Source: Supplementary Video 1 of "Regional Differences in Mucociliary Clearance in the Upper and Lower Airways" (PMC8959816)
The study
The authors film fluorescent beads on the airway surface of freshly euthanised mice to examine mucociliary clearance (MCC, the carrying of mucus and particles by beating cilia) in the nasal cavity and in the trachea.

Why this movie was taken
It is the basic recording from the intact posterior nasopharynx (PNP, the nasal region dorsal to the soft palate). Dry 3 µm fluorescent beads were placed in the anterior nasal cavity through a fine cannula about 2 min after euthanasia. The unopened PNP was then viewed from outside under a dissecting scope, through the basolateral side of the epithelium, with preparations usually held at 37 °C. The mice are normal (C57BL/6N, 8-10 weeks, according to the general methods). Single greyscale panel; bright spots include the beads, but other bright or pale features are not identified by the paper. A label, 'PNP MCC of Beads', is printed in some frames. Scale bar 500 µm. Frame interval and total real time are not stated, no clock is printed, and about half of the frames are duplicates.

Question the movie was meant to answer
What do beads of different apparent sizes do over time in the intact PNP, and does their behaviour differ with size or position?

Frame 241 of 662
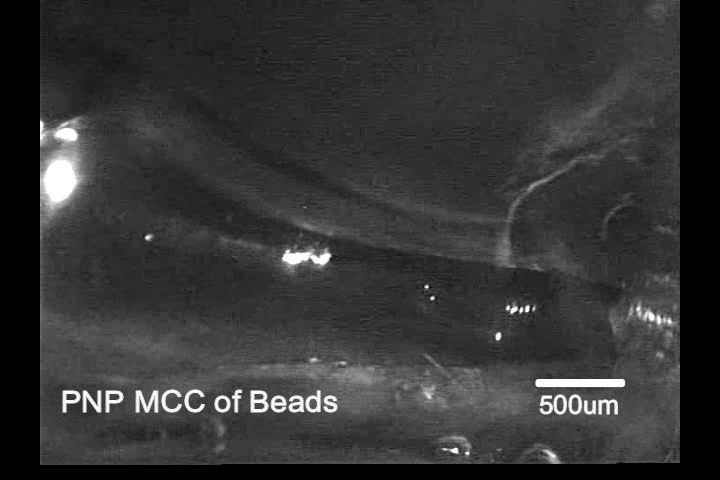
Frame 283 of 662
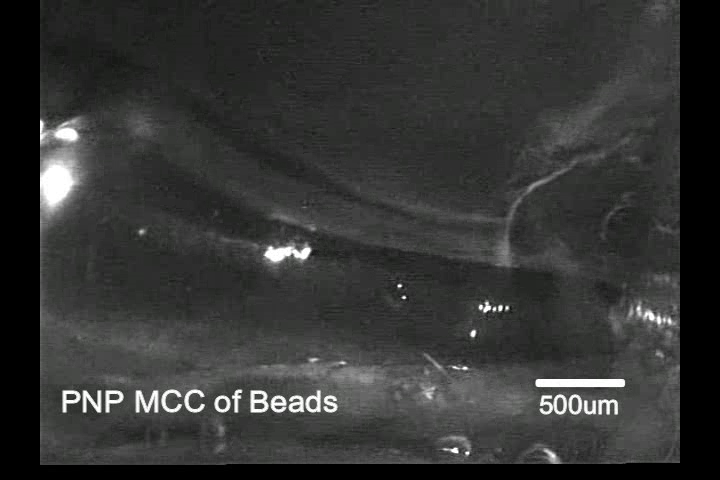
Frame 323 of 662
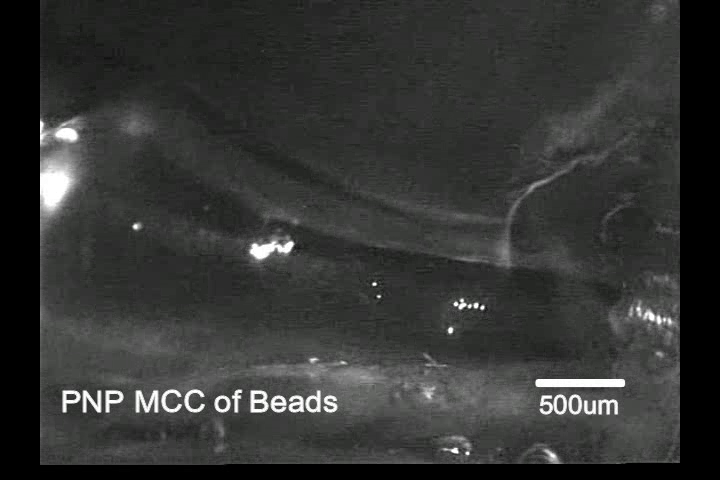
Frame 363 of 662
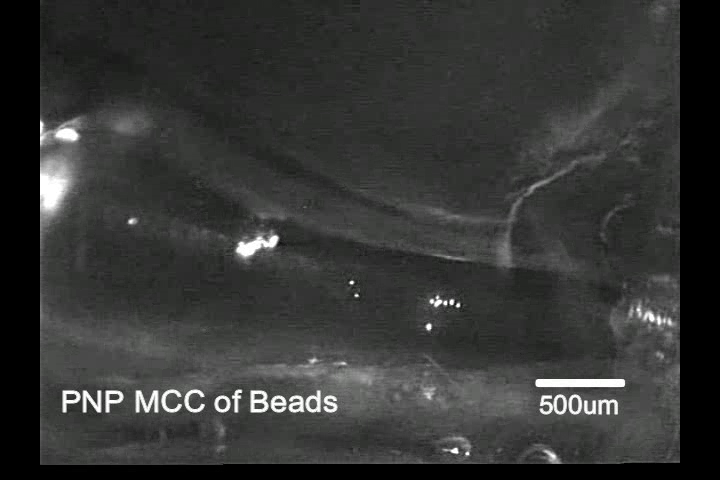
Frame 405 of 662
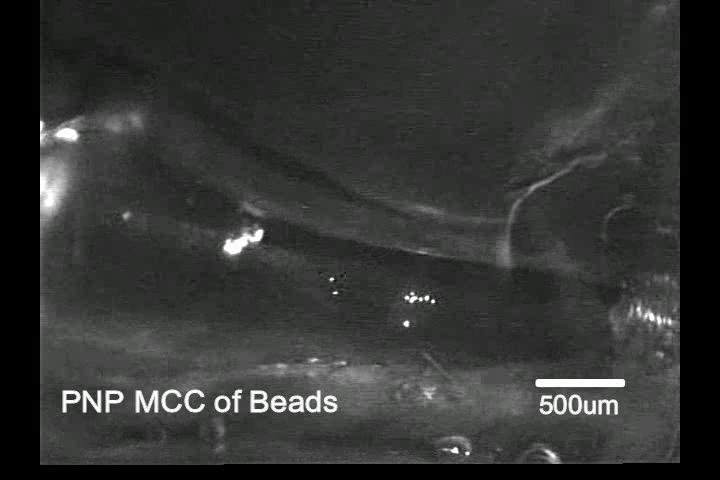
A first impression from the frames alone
The raft turns in the opposite sense to its own path. Seen: the raft's rear rises toward the upper margin, so its axis from rear to front points downstream and slightly down. Over the same frames its centre drifts upward, by about 7° early and about 15° late. Its axis (about 34°) and heading therefore end roughly 45-50° apart. The notes offered a curving duct as one cause of the turn, but a raft simply steered round this bend should rotate with its path. The order of events, shortening first (to about frame 323) and tilting after, is what a soft strand would do if pushed from behind into slower mucus: compress, then buckle or swing crosswise. Unequal drive across lanes could add to it. Inference: the raft reports in-plane strain of the mucus layer and is not just passive cargo. Viewing geometry could still distort the angle.

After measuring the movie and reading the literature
A bead raft swings across its own path
In one movie, one clump of beads carried by mucus through the back of a mouse's nose shortened and then swung until it lay roughly 45 degrees across its direction of travel; why it did so is not settled.

One raft in one movie turns against its own path. It enters lying nearly along its direction of travel. Its axis stays at -2 to -5 degrees to frame 221, passes zero near 265, reaches 33-34 degrees by 485-529 and then holds. Its path steepens the other way, unevenly, so axis and heading end about 41-51 degrees apart. Local landmarks move about 1 pixel or less and the duct margins stay put.

This is not general. Of three bead groups with a measurable axis, only the raft did it; a row and a pair turned with their paths, though the row never reached the raft's turning zone. The line from the row to a lone bead also turned in the raft's sense.

The first reader's order is roughly right. The ends close from about 50 to 38 pixels before any tilt and to 32-33 during it. The turn starts earlier than stated, near 241-265.

The mechanism is untested. A direct check of shape found what I had missed by eye: the front half tilts first, the bend grows from about 7 to 16 degrees by frames 281-319, and the raft is straight again by 521-599. Buckling or a tethered front would do this. So would a raft whose front simply enters a turning zone first.

I favour the last, at about even odds. Front and rear have nearly equal speeds when they pass the same point, so slowing belongs mainly to the place. The rear crosses each point above the front's route, by 3 pixels at x=420 and 22 at x=200. A neighbouring pair stretches crosswise from 11 to 19 pixels. Later particles head 7-9 degrees more steeply through the same place than earlier ones, in five of five position bins, though from few tracks.

Evidence against must stand beside this. A steady flow fitted to other beads predicts too little turning. A time-varying fit gives the right size only when beads above the raft are included, gives 1-2 degrees from those below, and misplaces the raft. Crossing paths of pair and row could mean two depths, and a single view through a curved wall cannot exclude foreshortening.

No second intact raft movie exists in the set. Video 2, an opened nasopharynx, shows little pair rotation over shorter travel. The paper reports linear, uniform transport and no raft orientation. The nearest published result is a model in which goblet-cell adhesion turns mucus strands orthogonal to flow, front buckling first. What remains is one real, modest case without a proven cause.

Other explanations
Viewing geometry (rear on a curved side wall, or two depths): about 20%. For: one view through a curved wall; image paths of pair and row cross (pair above the row by 8.5 px at x=480, below by 16 px at x=300), as two depths could give. Against: equal projected speeds at the same x; the legend puts beads on the ventral layer. No 3D test possible.
Compress-then-buckle of a soft strand: about 17%. For: shortening mostly first; the new shape test finds a transient front-led bend, -7 to -16 deg and back, so my earlier by-eye 'no fold' was wrong. Against: the bend is modest and vanishes while the raft stays tilted; front and rear slow alike at the same x. Blooming of the front lobe could add to the bend.
Adhesive tethering at the front: about 10%. For: front heading flattens at frames 301-479 and the front bends first. Against: no extra slowing of the front at the same x.
Drift, blooming or thresholding as the cause of the turn: under 3%.
Simple steering round the bend: rejected as sole cause; axis and path turn in opposite senses.

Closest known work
PMC10661087 (opened in passages), nearest: simulations in which goblet-cell adhesion turns bundled mucus strands from parallel to orthogonal to flow, the front buckling first; it states strands are found orthogonal in larger animals. Same: an elongated object leaves the flow direction, front bending first. Different: model of gland strands in uniform flow over about 6-10 mm. What is left as new: one bead raft in intact mouse PNP turning within about 1 mm and stopping about 45 deg from its path.
PMC5596833 (abstract only): piglet tracheal bundles move slower than surface liquid; anchoring suggested.
PMC6170422 (opened in passages): mouse tracheal rafts of various shapes, size-independent rate; no rotation in the passages returned.
PMC8959816 (source): linear transport, no rotation.

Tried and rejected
Stage or tissue drift and moving margins: rejected as the cause. Threshold effects: rejected. Steady flow fit: too little rotation. Time-dependent fit: right angle only with some tracers and with 15-44 px position errors, so not counted as proof. Gradients inside the raft reproduce its rotation but are circular. By-eye claim of no fold: withdrawn after the shape test. Automatic margin finder and upper-left drift patch: spoiled by bead glow. First raft seeds failed and were redone; automatic spot linking gave many spurious tracks, so named beads were seeded by hand, with 2 of 11 not recovered.

